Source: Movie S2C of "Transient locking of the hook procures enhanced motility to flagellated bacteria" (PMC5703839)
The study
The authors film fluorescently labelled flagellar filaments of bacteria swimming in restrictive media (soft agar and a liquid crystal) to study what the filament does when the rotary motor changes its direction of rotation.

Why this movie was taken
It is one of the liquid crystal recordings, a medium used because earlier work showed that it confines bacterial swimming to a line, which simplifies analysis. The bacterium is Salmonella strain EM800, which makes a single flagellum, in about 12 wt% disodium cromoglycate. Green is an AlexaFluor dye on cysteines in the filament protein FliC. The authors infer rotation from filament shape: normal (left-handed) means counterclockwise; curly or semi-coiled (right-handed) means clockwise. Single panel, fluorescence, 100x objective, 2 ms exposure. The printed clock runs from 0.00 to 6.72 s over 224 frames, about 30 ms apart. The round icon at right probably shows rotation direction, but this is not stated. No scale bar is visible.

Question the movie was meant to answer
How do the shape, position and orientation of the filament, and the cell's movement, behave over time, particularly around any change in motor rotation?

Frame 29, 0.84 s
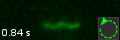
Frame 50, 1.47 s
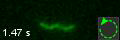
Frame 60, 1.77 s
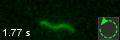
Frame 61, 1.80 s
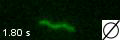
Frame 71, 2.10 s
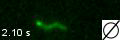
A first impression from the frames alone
Travel reverses between two counterclockwise runs because the filament appears to have moved to the other side of its motor. Seen: the filament has the same shallow normal wave in both runs, but its travel and its wave direction are both opposite. In between it collapses to about half length, re-extends well beyond its former leading end, and regains the normal wave from the icon-side end. Established: a left-handed filament turned counterclockwise sends waves away from its motor and pushes the cell. Inference: the cell did not back up by running the motor the other way. It used a short clockwise episode to re-seat its only flagellum on the opposite side, then pushed again. For a cell confined to a line this would work as a turn without rotating the body. The body is unlabelled, so its position is inferred.

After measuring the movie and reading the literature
A bacterium reverses by flipping its flagellum
A bacterium with a single flagellum reverses its travel when the flagellum folds over to the other side of its attachment point and then pushes again in its original shape, which is the main result the source paper already reports and draws.

The first reader saw one cell travel away from the icon, collapse its filament and travel back with the same filament shape, and concluded that the flagellum had changed sides. The pixels agree, for one reversal in one cell. The filament moves at -0.29 px per frame in the first run and +0.30 in the second, and its 18 px wave leaves whichever end is leading: at least 13 times more rightward than leftward power in frames 1-50, at least 10 times the reverse afterwards. The first run has nearly stalled by frames 45-61, so the cited interval shows the reversal less well than frames 1-45.

In between, the filament shortens from 35 to 18 px and re-extends to 34, passing 27 px beyond its old leading end. It folds past a base that stays within 38-48 px. The simplest fixed-base hairpin does not fit exactly: the trailing end moves 3.1 times faster than the leading edge, not twice, and the base estimate drifts by about 8 px; S2A, where the hairpin can be seen, departs the same way. An independent check favours the flip. The bright fold appears at the left end in the first event, but in a later pause, frames 163-166, a bright tip appears at the right, where the base should now be.

Two things remain untested. The body cannot be seen, so its unchanged orientation is inferred. The cause, a locked hook, is the authors' hypothesis.

Both reversal movies opened repeat the flip, with three events: one in S2A, with the same reversal of wave direction, and two in S2B (-0.52, +0.52, -0.51 px per frame). The S2B flips join mostly clockwise-labelled runs, so normal-to-normal reversal is seen in S2A only. In both non-reversal movies, S3A and S4A, travel never reverses.

The paper says all this. Its case A describes the filament dragged from back to front, a short curly run, and normal swimming the other way without body reorientation, and it names S2C as an example. Fig. 3 shows it frame by frame, Fig. 5 draws it, and Fig. 6 shows the outcomes without reversal. Reversal by moving the bundle across the body is also described in E. coli swarms without motor switching (PMC7326100). The observation and interpretation are right, but they are the source's headline finding, so the score is low.

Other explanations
1. Motor runs backwards and the filament pulls. Against: same normal shape, waves leave the new leading end, filament folds. Under 2%.
2. The whole body turns end over end. Against: leading edge extends while the other end is drawn in, and S2A shows a hairpin; the paper states no body reorientation in the liquid crystal. Not directly excluded, body not visible. About 3%.
3. Drift or flow. Against: wave direction flips and shape changes. Under 1%.
4. Flip caused by bending at the normal-to-curly junction or by hydrodynamics and not by a locked hook. Concerns cause only; the paper argues against the junction bend; this movie cannot decide.
5. Aliased wave direction. Would have to reverse with travel in 2 of 2 events; unlikely.

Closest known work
PMC5703839 (source, opened in full): same movie, same event, same explanation, plus the locked-hook hypothesis. What is left as new: nothing biological; only my numbers for wave direction and fold speeds.
PMC7326100 (passages opened): E. coli swarmers lacking cheY reverse by the bundle rolling to the other side of the body; it cites Turner et al. 2010 (not opened) for wild-type reversal with normal-to-curly change and motor switching. Same: propeller changes sides, cell backs up. Differs: many flagella, swarm, no switching.
PMC5711944 (abstract only): P. putida polar bundle pushes, pulls or coils round the body; different species and mode.

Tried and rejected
Search for the unlabelled body as a faint patch beyond the filament ends: differences of 1-2 grey levels, confounded by compression, inconclusive. Fixed-base equal-arm hairpin: speed ratio 3.1 here and about 2.6-3.5 in S2A, not 2, so only an approximation. Base estimate after frame 80 fails (falls to 15), as the right edge is then the base and not the tail. Regain of normal wave from the icon-side end: too noisy. Repeated frames: none.

